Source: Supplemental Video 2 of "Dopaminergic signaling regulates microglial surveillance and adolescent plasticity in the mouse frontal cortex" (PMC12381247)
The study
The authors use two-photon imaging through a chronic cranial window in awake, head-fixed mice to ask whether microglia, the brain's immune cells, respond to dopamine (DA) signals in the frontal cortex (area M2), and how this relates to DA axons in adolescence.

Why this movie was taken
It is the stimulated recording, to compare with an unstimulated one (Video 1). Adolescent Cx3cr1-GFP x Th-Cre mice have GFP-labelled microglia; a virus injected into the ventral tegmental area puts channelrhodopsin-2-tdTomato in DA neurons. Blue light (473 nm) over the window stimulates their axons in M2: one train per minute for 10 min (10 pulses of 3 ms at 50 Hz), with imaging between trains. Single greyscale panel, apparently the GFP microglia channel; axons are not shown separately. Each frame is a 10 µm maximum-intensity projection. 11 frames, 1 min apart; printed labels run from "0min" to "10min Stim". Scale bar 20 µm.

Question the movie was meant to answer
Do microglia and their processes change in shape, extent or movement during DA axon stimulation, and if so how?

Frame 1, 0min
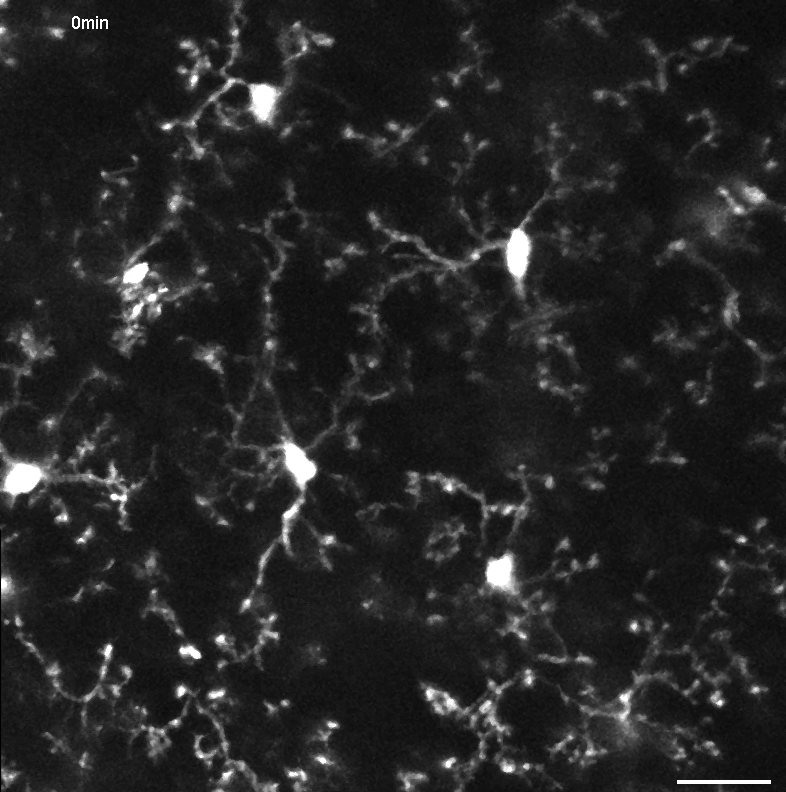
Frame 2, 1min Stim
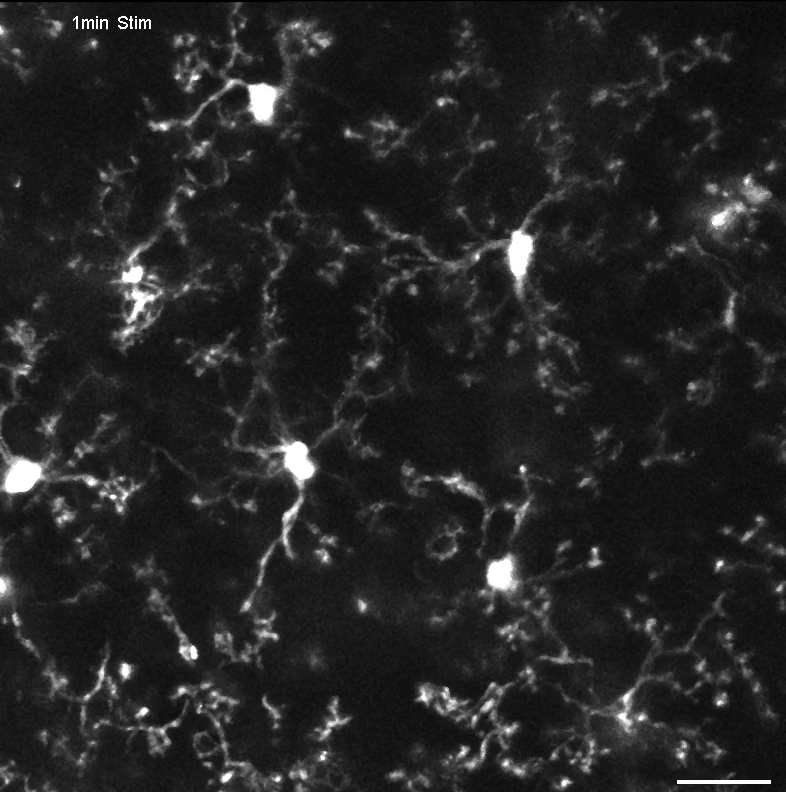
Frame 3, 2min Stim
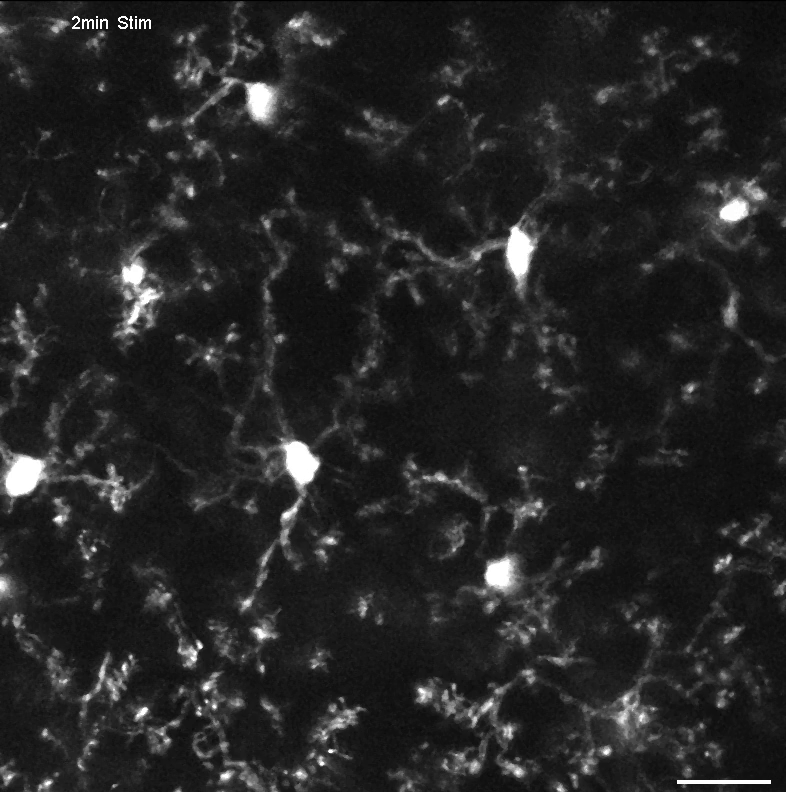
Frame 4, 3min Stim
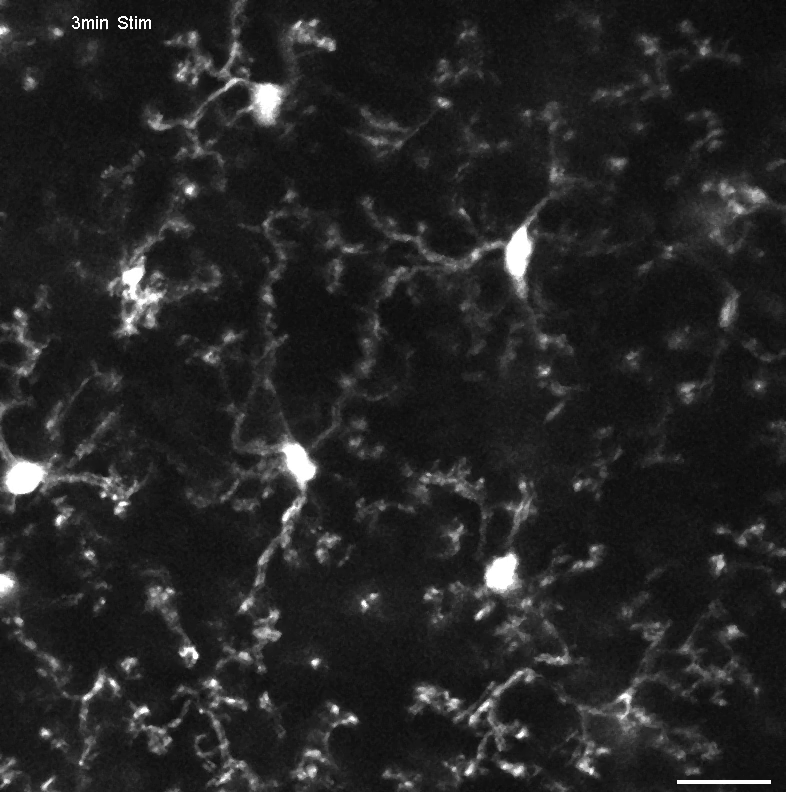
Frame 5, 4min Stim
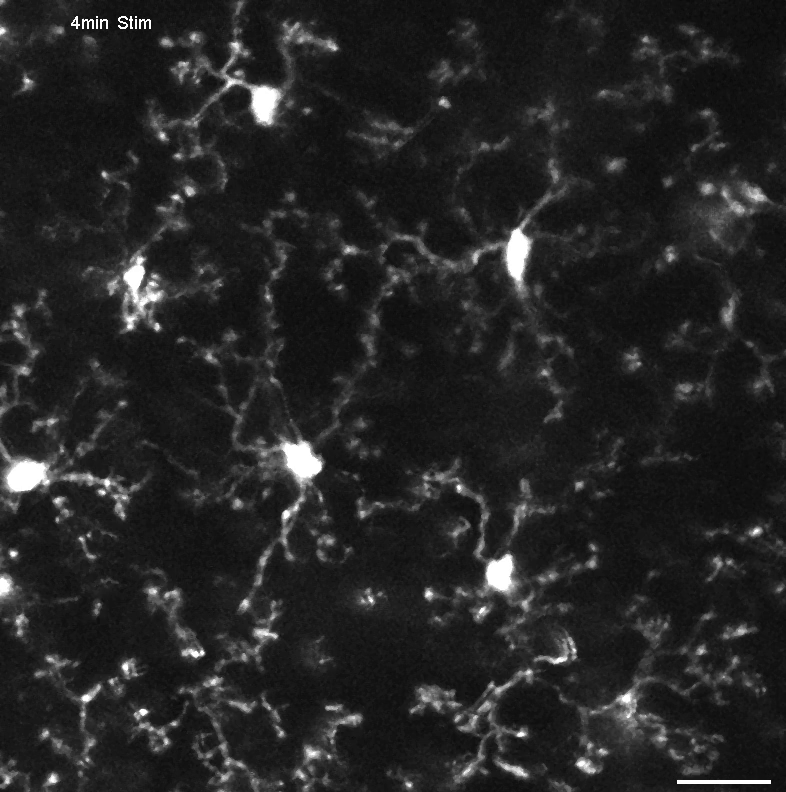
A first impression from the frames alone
Both arms of one U-shaped process disappear while their shared node stays as a bright fixed knob. Frames: at 0-1 min the process is a continuous U, with a long beaded arm running up toward the left edge and the shorter upturned arm already described. The upturned arm shortens steadily. The beaded arm, which the notes did not follow, is fragmented by 3-4 min, and only a separate small cluster is left near its path. The node and the stalk below it remain bright and in place until 10 min. Inference: loss of two sister arms down to a common branch point suggests a signal acting on one sub-branch of the arbor, or a branch-point checkpoint that stops retraction, rather than independent tip flicker. The beads before the loss could mark an unstable branch. A change in depth could still hide the beaded arm, so that half is less secure than the upturned arm.

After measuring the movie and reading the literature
One process arm shortens; its sister probably stays
In one forked microglial process, one arm shortened to the fork over ten minutes, while the inner part of the other arm thinned but most likely stayed attached and ended in a growing tuft, so the claimed loss of both arms is not supported.

What could not be tested comes first: there is no z-stack, no mark of which cell owns which strand, no axon or calcium signal, and no matched unstimulated control with a smooth time course (Video 1 fails that). Cause and mechanism are therefore open. All that follows on the U concerns one process in one movie.

The U-shaped process at lower left begins with a short upturned arm and a longer beaded arm joined at a node. The first reader saw both arms vanish and the node remain, and proposed a signal confined to that fork or a stop at the branch point.

The upturned arm does shorten, from 12.6 to 1.3 µm, without drift, dimming or disordered frames. The node stays in 11 of 11 frames, but swells about 2.7-fold in signal until 7 min and then declines. Inference: material from the retracting arm gathers there.

The beaded arm is probably not lost to the node. Its inner 9 µm thins but remains visible at 9-10 min. In a fan of directions around the node, the left direction holds signal in 10 of 11 frames, and at the end only left and stalk stand out, whereas the upturned direction falls to background. This is not strong: the arm's weakest point drops from 65 to 45, close to the upper tail of random strips, and my first path test proved unspecific when given a control. The arm ends in a tuft whose signal grows about 1.5-fold. What clearly goes is the strand beyond the tuft, where a gap opens at 4 min with both ends still present.

The two arms thus seem to have had different fates, which removes the basis for a fork-wide signal here. The wider test is mixed. Sister segments are both lost more often than near non-sisters in 4 of 4 movies, and correlate at 0.23-0.37. After brightness removal only 1 of 4 stays above zero, and sisters also lie closer together. The pattern appears in the unstimulated adult movie too. Nodes survive only about half of terminal losses (46-57%), so they are no general stop.

Terminal losses are common, 41 of 234 here and 14-18% per 5 min across four movies. Ordinary turnover is the simplest reading (about 75%). The paper reports retraction as bulk area (Figs 2, 4, 6, 8), and light alone has no bulk effect (Supplemental Fig. 5). Independent process movement and calcium borders at branch points are in print (PMC12772526). Nothing new is established by this event.

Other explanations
1. Signal confined to one sub-branch that removes both arms, about 5% for this event. Test needed: joint loss here, and sister coupling elsewhere. Against: 0 of 1 process lost both arms to the node, on the best reading. For: sister r=0.37 (0.13-0.55) here against 0.01 for near pairs, and 0.23, 0.26, 0.25 in the other three movies; excess of both-lost pairs in 4 of 4. Weakening it: brightness removed, r is 0.26 (-0.04 to 0.53) here and 0.14-0.16 elsewhere, above zero in 1 of 4; pairs where both are terminal include zero in 4 of 4; 0-10 min r=0.05 from 34 pairs and both-lost 2.9% against 6.4% by permutation. Sisters lie closer (17-20 against 27-29 px) and may be a segment and its continuation. Signals themselves: not testable here.

2. Branch node as checkpoint, about 10%. For: this arm slows and ends 1-2 µm from the node (1 of 1). Against: the node survives in only 46% of 41 terminal losses here and 55-57% in the other movies, and the movie ends with no sign of what happens next.

3. Depth change. About 10% for the upturned arm; about 40% for the outer strand. The z-stack is not available.

4. Dopamine stimulation caused this retraction, about 15%, cannot tell. The paper's group data support more retraction on average; terminal loss rates do not separate the movies (14-18%), with one movie per condition and an adult as the unstimulated one.

5. Drift, bleaching or splicing: under 3%.

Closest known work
Nearest, PMC12772526 (opened, passages): microglial calcium events stop at branch points in 55 of 55 events analysed, in one or both daughters; it also states that processes move independently, citing earlier work. Same: branch points as borders. Differs: calcium over seconds, not retraction. Left as new: only whether sister branches share retraction fate, which this event does not show.

PMC12381247 (source, opened): same field, bulk retraction.

PMC7402678 (opened, passages): processes of awake mice classed as retracting, stable or extending; no sister test.

PMC5783715 (opened, passages): continual extension and retraction as baseline surveillance.

PMC10746140 and PMC9946443 (abstracts only): surveillance varies with brain state or neuronal activity.

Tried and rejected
Free best-path test of the left arm: not specific (60% of bright-spot pairs pass), replaced by a fan test.

Sister coupling: r=0.05, 0.37, 0.26 in this movie by version; not settled.

Node as a stop rule: not supported (46-57% node survival).

Segment method check: scores the upturned arm 1.0 to 0 and the node 1.0 throughout, but the thin left arm unreliably.

Video 1 as timed control: rejected. Frames 6 and 11 correlate at 0.96 and frames 1 and 10 at 0.86, while neighbours 1-2 and 5-6 are 0.63; shuffled order or depth jumps, not resolved.

